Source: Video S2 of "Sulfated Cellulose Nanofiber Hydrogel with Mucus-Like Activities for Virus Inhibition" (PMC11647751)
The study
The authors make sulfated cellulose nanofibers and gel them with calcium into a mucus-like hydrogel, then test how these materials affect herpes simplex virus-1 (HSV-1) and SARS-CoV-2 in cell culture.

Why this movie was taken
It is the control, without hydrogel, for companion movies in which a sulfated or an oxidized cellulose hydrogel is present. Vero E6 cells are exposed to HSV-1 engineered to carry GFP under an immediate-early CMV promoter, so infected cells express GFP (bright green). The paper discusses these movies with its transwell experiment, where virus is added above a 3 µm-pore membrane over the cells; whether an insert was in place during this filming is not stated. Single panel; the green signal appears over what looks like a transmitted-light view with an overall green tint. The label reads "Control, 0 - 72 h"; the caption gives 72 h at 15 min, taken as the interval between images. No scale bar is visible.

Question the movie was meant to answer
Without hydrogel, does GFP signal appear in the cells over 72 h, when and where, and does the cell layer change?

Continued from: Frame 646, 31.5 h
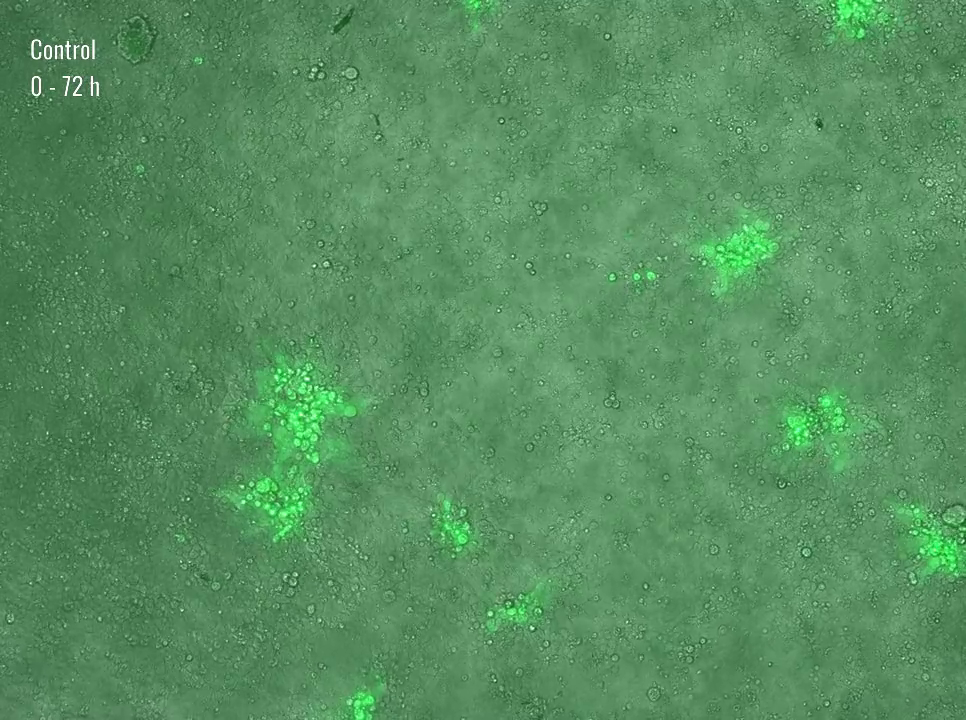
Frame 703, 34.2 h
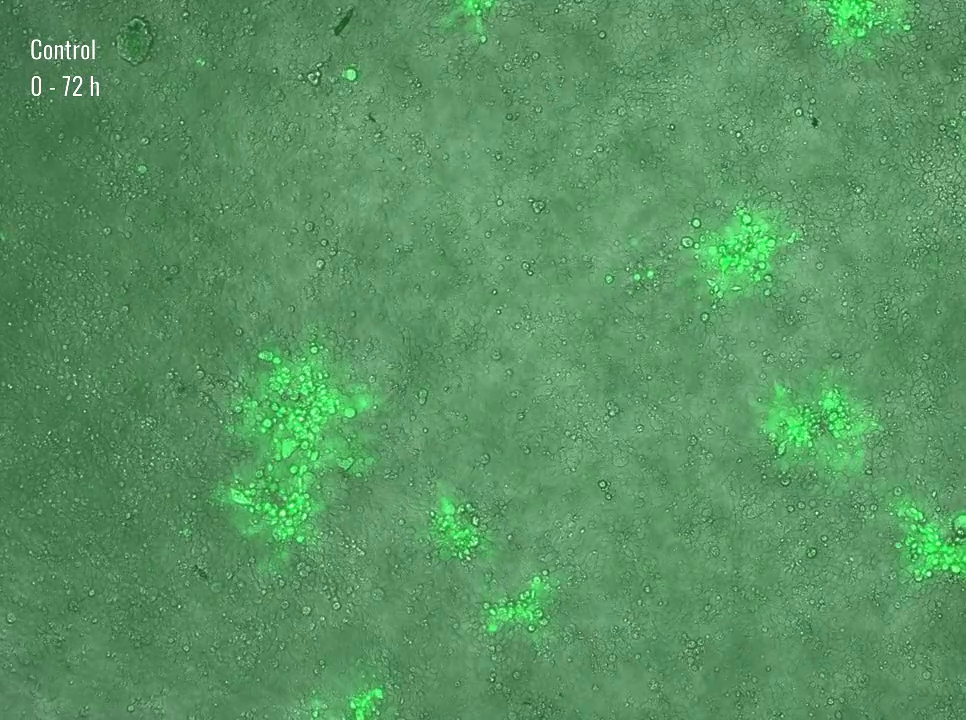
The infection fronts keep advancing, and the two left-hand plaques are now one. In the strip between them, flat, dim cells brighten from about 32.4 h, and a large, smooth GFP-filled body appears there by 32.9 h. It could be a swollen cell or several fused by viral glycoproteins, but its nuclei cannot be seen. The lower cluster's dim, flat arm likewise becomes bright, rounded bodies by about 33 h, again placing GFP expression before rounding.

At right, flat GFP-positive cells broaden the fringe of the split plaque, while GFP-poor rounded bodies occupy its centre. These have probably leaked their reporter as their membranes failed.

Two large, previously dark bodies also gain GFP: a refractile clump beside the right-edge plaque by about 32.9 h, and a sphere toward the upper left, several cell widths from the nearest plaque at the top margin, from about 33.3 h. The sphere brightens steeply over the next hour, so it is probably a living, rounded cell expressing the viral genome after infection by free virus, and spread may no longer be purely local. It could be a loosely attached body, however, and no attached neighbour there yet expresses GFP.

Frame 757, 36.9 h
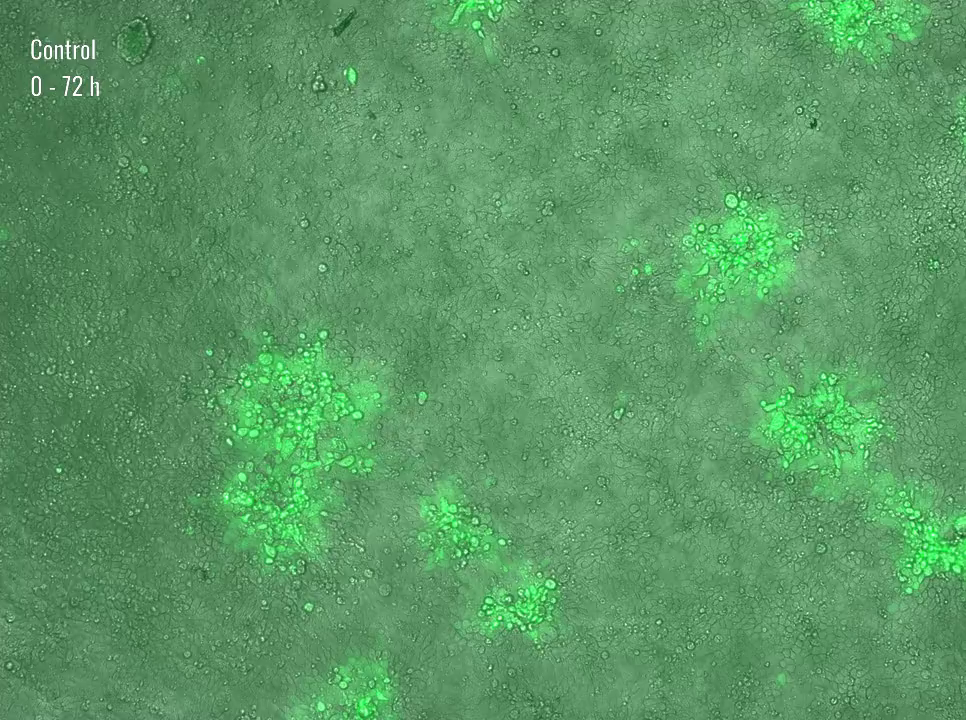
The infection is now advancing as broad fronts that begin to bring separate plaques together. Flat, dim GFP-positive cells fill much of the gap between the split plaque at right and the right-edge plaque by about 36 h, and the two small lower clusters grow toward each other as flat cells between them switch on GFP and rounded bodies appear. A diffuse fringe also brightens at the bottom plaque from about 35.6 h, and a flat tail extends below the upper-right plaque from about 36 h. Progeny virus is probably still infecting the cells nearest each source, while rounding follows inward.

Several small bodies away from the fronts also gain GFP, including one just right of the large left-hand plaque by about 35.1 h. A faint patch within the dark sheet at lower right from about 36 h may be a new founder. These favour some spread by released virus, although loose infected cells could contribute. The distant upper-left sphere has become smaller and elongated without lighting neighbours, so it has not founded a plaque.

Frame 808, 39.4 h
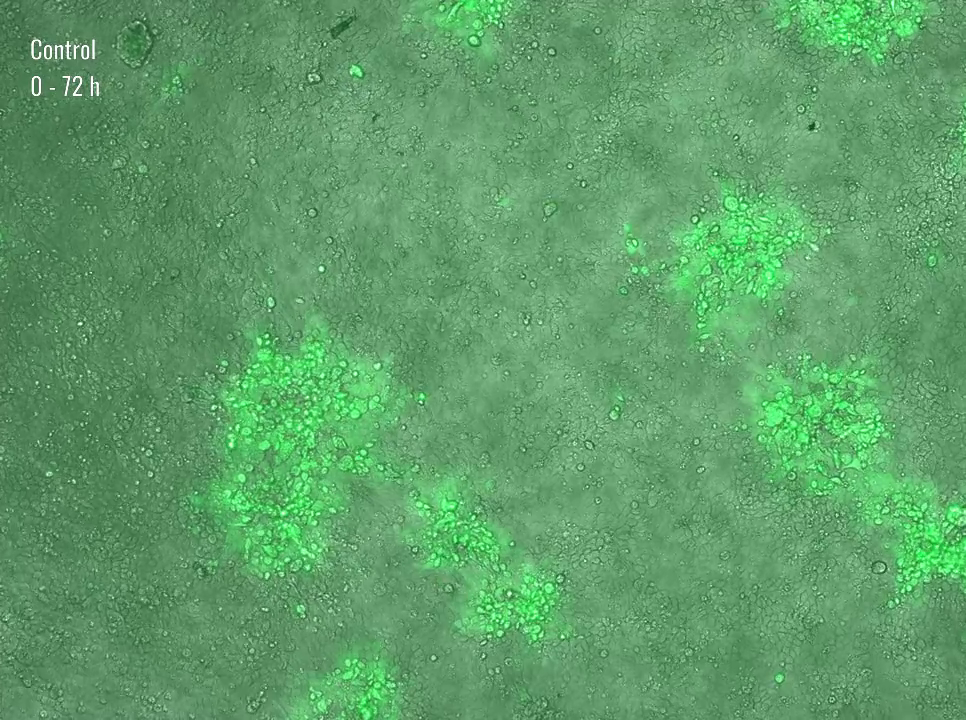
The infection fronts are knitting neighbouring plaques together while new sites light up in the intact sheet. The two small lower clusters now meet, as GFP-positive cells fill the strip between them, and the fringe of the large left-hand plaque reaches toward them. At right, the bridge between the split plaque and the right-edge plaque becomes more continuous. The flat tail of the upper-right plaque breaks into bright, rounded bodies by about 38 h, again placing expression before rounding.

The faint patch at lower right becomes a compact, bright body from about 37.7 h, so it was probably a real infected cell that has since rounded, though its neighbours remain dark. A speckled patch near the upper left strengthens by about 38.9 h, and a faint one appears in the upper centre from about 38 h. If they persist, these distant sites favour released virus seeding the sheet.

The upper-middle focus gains GFP-positive bodies, so my view that it had stalled now looks premature; virus from the nearby plaque could also explain this.

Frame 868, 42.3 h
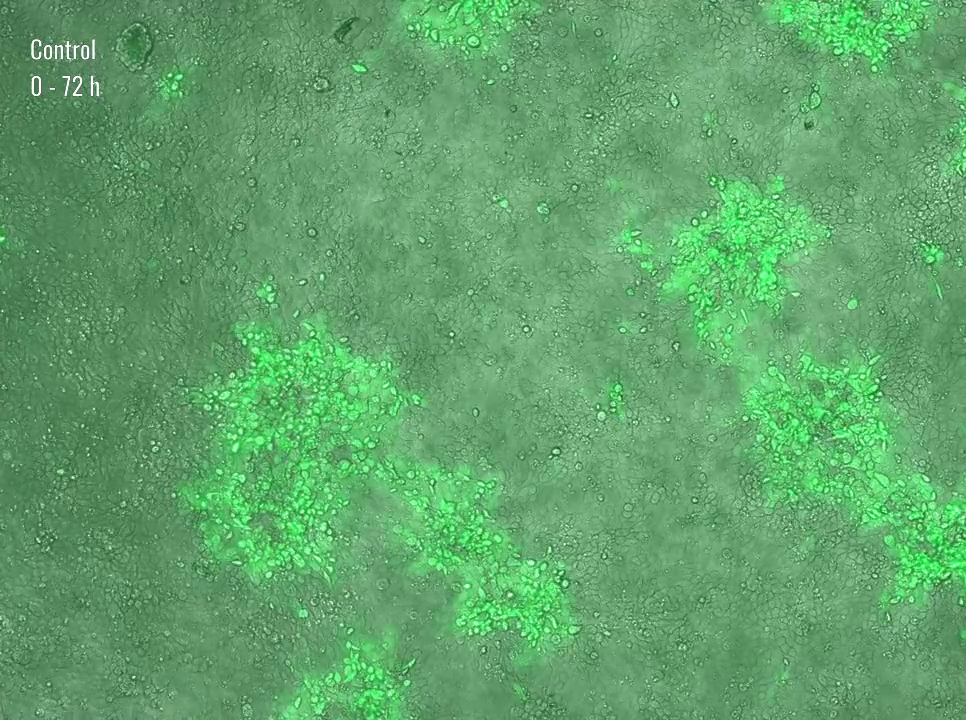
The infection has linked the large left-hand plaque to the two lower clusters, making one continuous chain. Dim, flat cells in the gap gain GFP from about 40.3 h, and rounded or spindle-shaped bodies fill it by about 41.3 h. On the plaque's right shoulder, a diffuse, flat GFP-positive area likewise breaks up into separate bodies by 42.3 h, probably as infected cells lose their grip on one another and the substrate. Behind this front, GFP-poor patches open in the lower core from about 40.8 h, which fits the oldest cells leaking reporter or detaching. At right, the upper plaque's tail almost reaches the split plaque.

The upper-left speckled patch becomes a small cluster of GFP-positive bodies by about 40.8 h, supporting a true distant focus. Small groups also strengthen between the left and right plaques and near the right edge. The lone lower-right cell swells and dims at about 40.2 h and is a faint, fragmented remnant by 41.3 h, probably as its membrane fails and GFP dilutes or escapes. By 42.3 h faint, flat GFP appears beside the remnant, so it may already have infected a neighbour.

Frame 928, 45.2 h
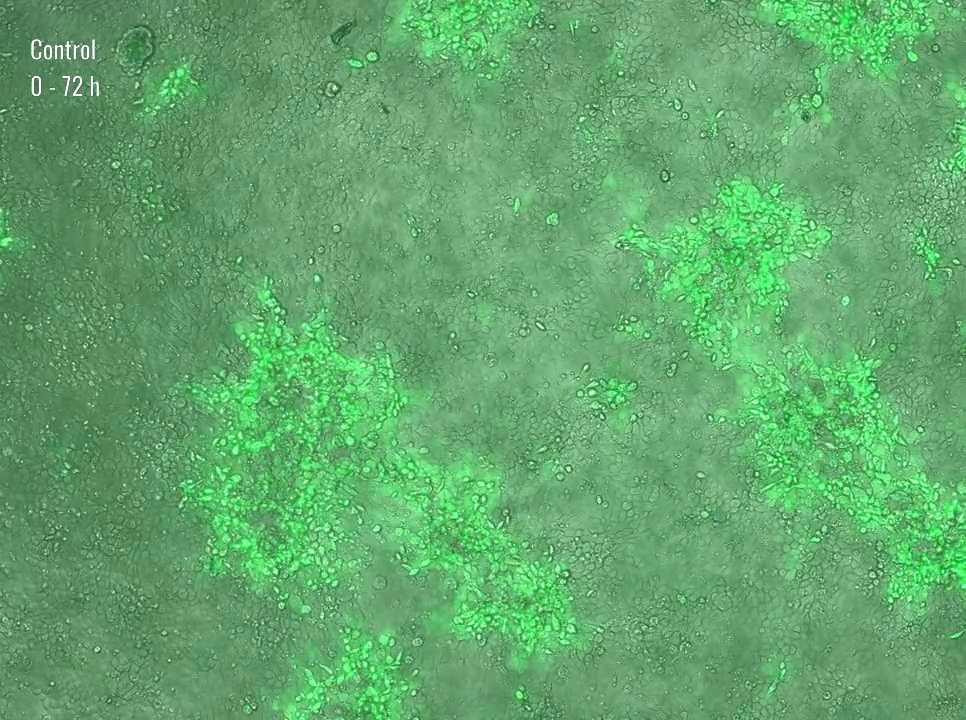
The infection now grows from its secondary sites as well as from the old plaques, which fits released virus seeding the sheet and each new focus then spreading locally. The small group between the left and right plaques opens into a rosette of rounded and elongated GFP-positive cells by about 43.8 h, and the upper-left focus gains a flat, diffuse fringe by 45.2 h. Faint, flat patches also appear in the upper centre and beside the upper-right plaque. At lower right, spindle-shaped GFP-positive cells with a flat fringe appear from about 43.2 h at the very site where the lone cell broke up, so that seeding event was productive and its host's death came before, or with, spread to neighbours.

At right, GFP-positive cells close the gap between the upper plaque's tail and the split plaque, linking them with the right-edge plaque. The large left plaque advances little, but its rounded cells gather into strands around GFP-poor areas, probably as weakened adhesions let cells pull together while the oldest leak reporter or detach. GFP-positive areas now cover nearly a third of the field, while the uninfected-looking sheet between foci stays continuous.

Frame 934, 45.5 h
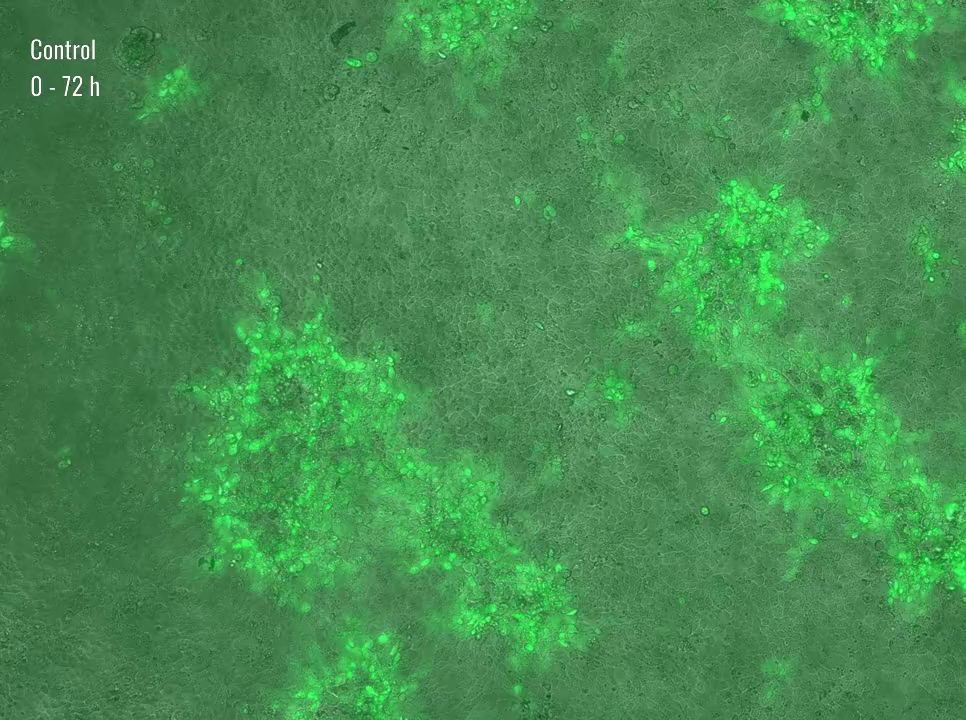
The infection fronts show no definite advance over this quarter hour: the chain of plaques at left, the linked plaques at right and the upper-left focus keep their GFP-positive outlines. Reporter build-up in another ring of cells would take longer than this.

Most of the refractile rounded bodies disappear or lose contrast at once, both over the uninfected-looking sheet and inside the plaques, while the cell borders turn from dark to bright. The two companion wells change in the same way at the same moment, even the sulfated-hydrogel well with almost no GFP, so this is not viral killing. The instrument was probably refocused toward the sheet, though a disturbance of the whole plate that moved loose cells could contribute.

The new view shows GFP-negative Vero cells still tightly packed with continuous borders right up to the plaques, so monolayer damage remains confined to infected areas. The small central rosette now shows only a few GFP-positive cells with a diffuse fringe, so some of the rounded bodies I counted in it may have been loose cells lying over a smaller attached focus.

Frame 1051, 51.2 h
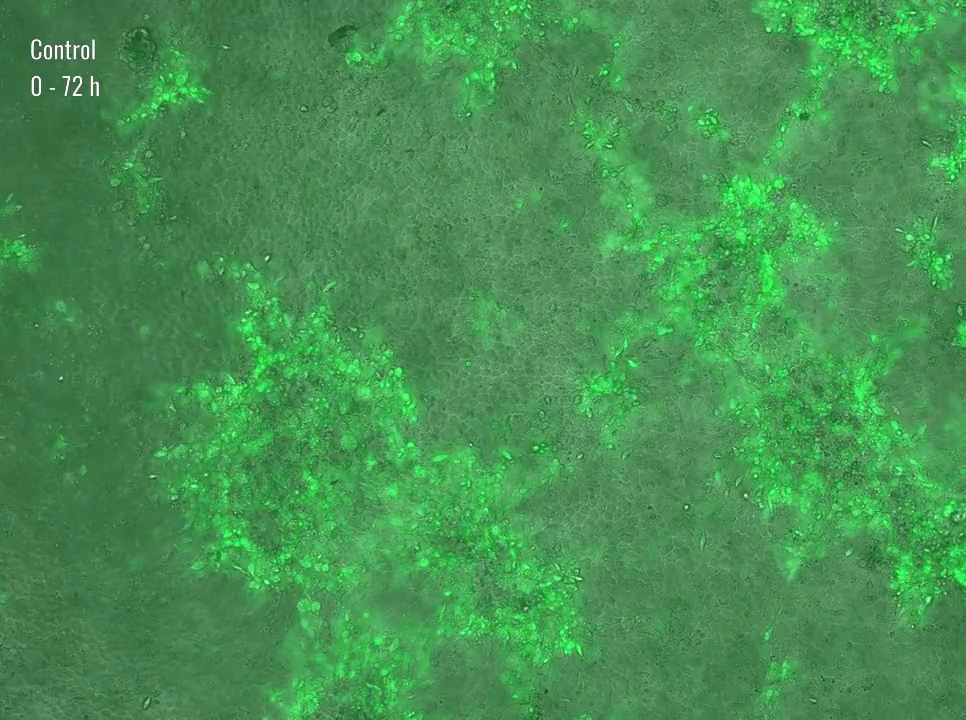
The infection now spreads by joining its foci into a network, while the oldest plaques burn out at the centre. Flat GFP-positive cells and then rounded bodies fill the strip above the upper-right plaque from about 47.4 h, and the central rosette enlarges and connects to that plaque through a diffuse band by about 49 h, confirming it as an attached, productive focus. By 51.2 h a chain of GFP-positive bodies nearly links the upper-right and top-right plaques, and the bottom plaque reaches the large left one. Secondary foci at upper left and near the right edge also grow, as expected if each releases virus to its neighbours.

The large left plaque creeps outward more slowly. Its bright rim surrounds a widening, granular, GFP-poor interior, probably because long-infected cells lose membrane integrity and reporter, leaving debris still attached rather than a cleared hole. Elsewhere, GFP-negative cells remain tightly packed, so damage still follows infection.

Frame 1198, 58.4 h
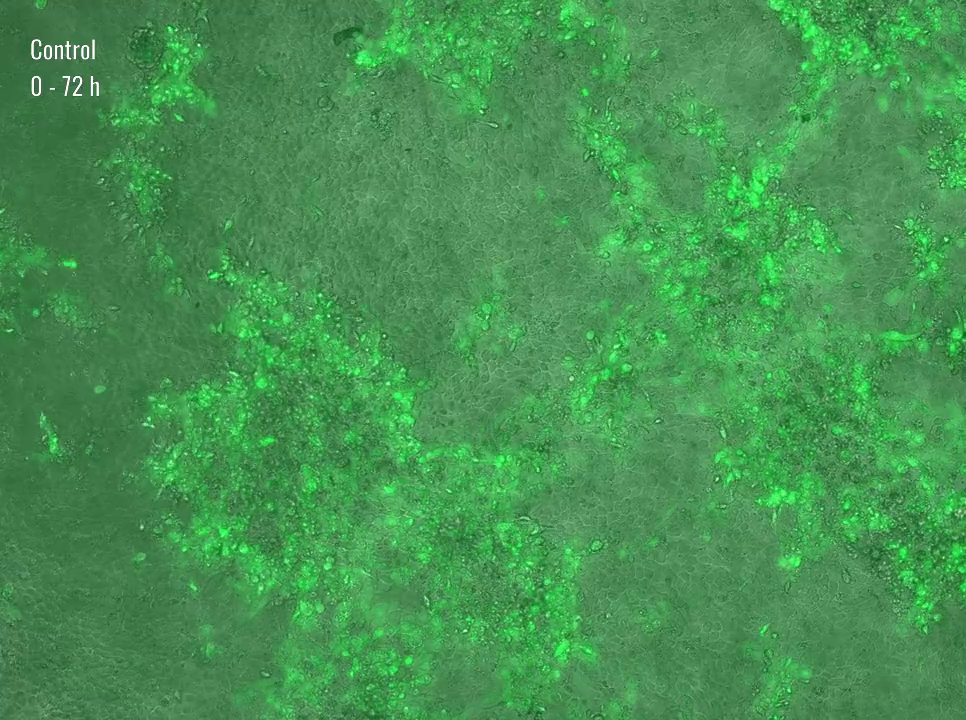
The infection now spreads more by filling the gaps between plaques than by pushing the oldest fronts outward, while death moves through the cores. The two nearly balance: the GFP-positive share of the field climbs only from about 37% at 51 h to a peak near 42% at 57 h, and the brightest areas already shrink from about 52 h. GFP-positive cells fill most of the strip between the large left and bottom plaques, and flat ones between the central rosette and the left-hand chain nearly join them. The upper-left and left-edge foci also widen, and a faint central patch becomes a cluster of bright bodies from about 53.6 h, confirming another productive focus.

In the upper-right plaque, the bright core breaks into granular, GFP-poor material from about 54.8 h, as the split plaque's did earlier, probably as late-stage cells leak reporter. Beside the split plaque, a flat, diffuse GFP-positive patch at 52.4 h condenses by about 53 h into a bright body with a tapered extension. This is probably a retracting cell still held by adhesions, though a small syncytium is possible.

The large upper-central sheet remains mostly GFP-negative and continuous, so susceptible cells still remain.

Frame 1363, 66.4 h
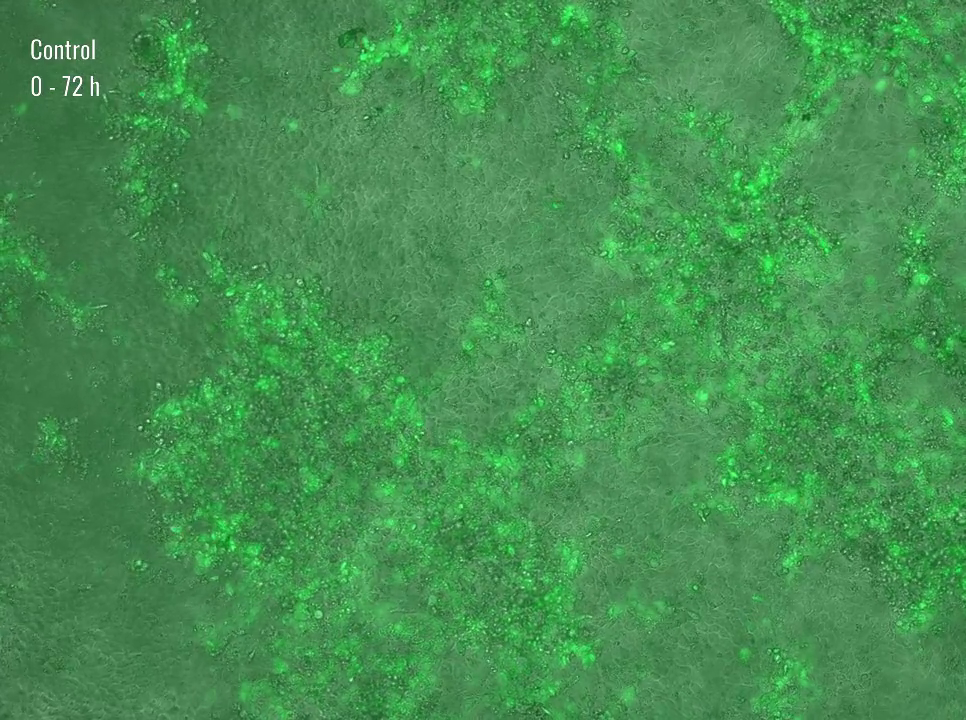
Death is now overtaking new infection in the linked plaques, and the GFP-positive share of the field falls back to about 37%. By about 62 to 64 h, small round bodies, many GFP-poor, fill the ground between the upper-right and split plaques, and the large left plaque turns granular almost to its rim. Late-infected cells there are probably fragmenting and leaking reporter, so falling GFP marks cell loss rather than recovery. In the companion well with oxidized hydrogel GFP-positive area still grows over these hours, so bleaching alone is an unlikely cause. The debris stays attached, so no cleared hole opens.

The cell with the tapered extension beside the split plaque pulls into a rounded, lumpy body by about 60.5 h, turns speckled by 62.4 h and fades over the next two to three hours. This fits a retracting cell losing its last adhesions, then breaking down; whether it was a syncytium stays unresolved.

Infection still finds fresh hosts: GFP-positive cells join the central rosette to the left-hand chain, and faint flat patches strengthen right of the bottom plaque from about 60 h and at two places within the upper-central sheet from about 61 h, probably seeded by released virus. The rest of that sheet remains continuous and mostly GFP-negative.

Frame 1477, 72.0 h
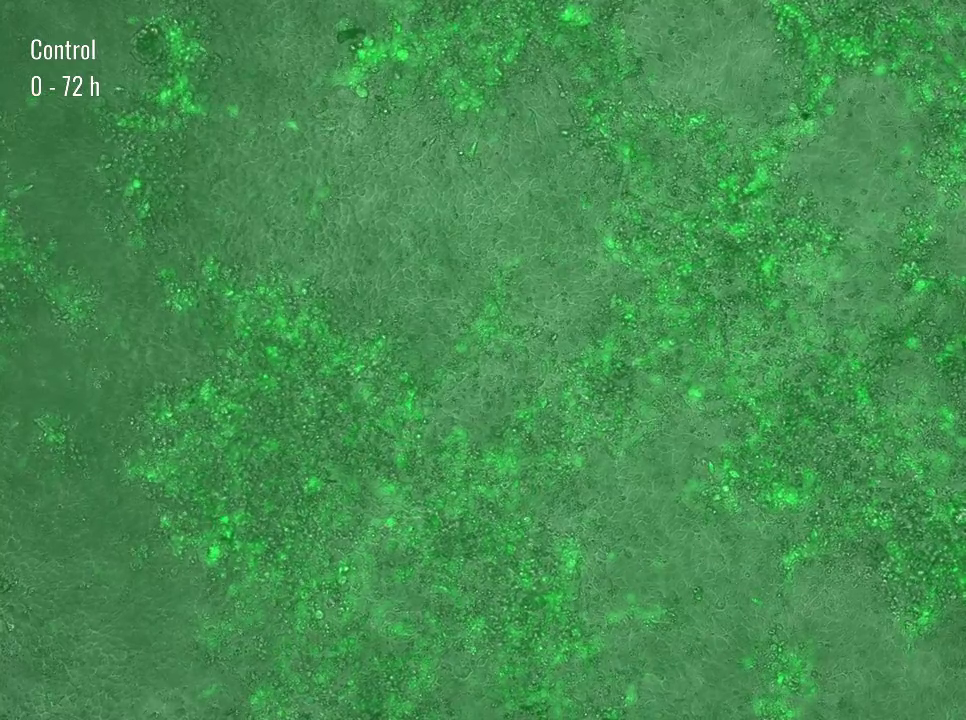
Cell death now outpaces new infection, so the linked plaques lose GFP while their borders barely advance: the GFP-positive share of the field drops from about 37% to 32%. In the upper-right plaque, the short arm of bright cells on its right side breaks into small, GFP-poor round bodies by about 69 h, and the strand running toward the top-right plaque dims. The large left plaque and the left-edge focus also become duller and more granular. This fits late-infected cells leaking reporter as their membranes fail, although bleaching could add to the dimming. Their remains stay attached, so the plaques still do not clear into holes.

New infection continues weakly. Flat cells right of the bottom plaque keep their GFP. Within the upper-central sheet, one faint flat patch contracts into a small spindle-shaped cell at about 69.5 h, again expressing GFP before changing shape, while the other holds its faint GFP without becoming a plaque.

Without hydrogel, scattered first infections have thus grown into a merged, dying network within 72 h. The GFP-negative sheet between plaques remains continuous, so loss of the layer is extensive but incomplete.

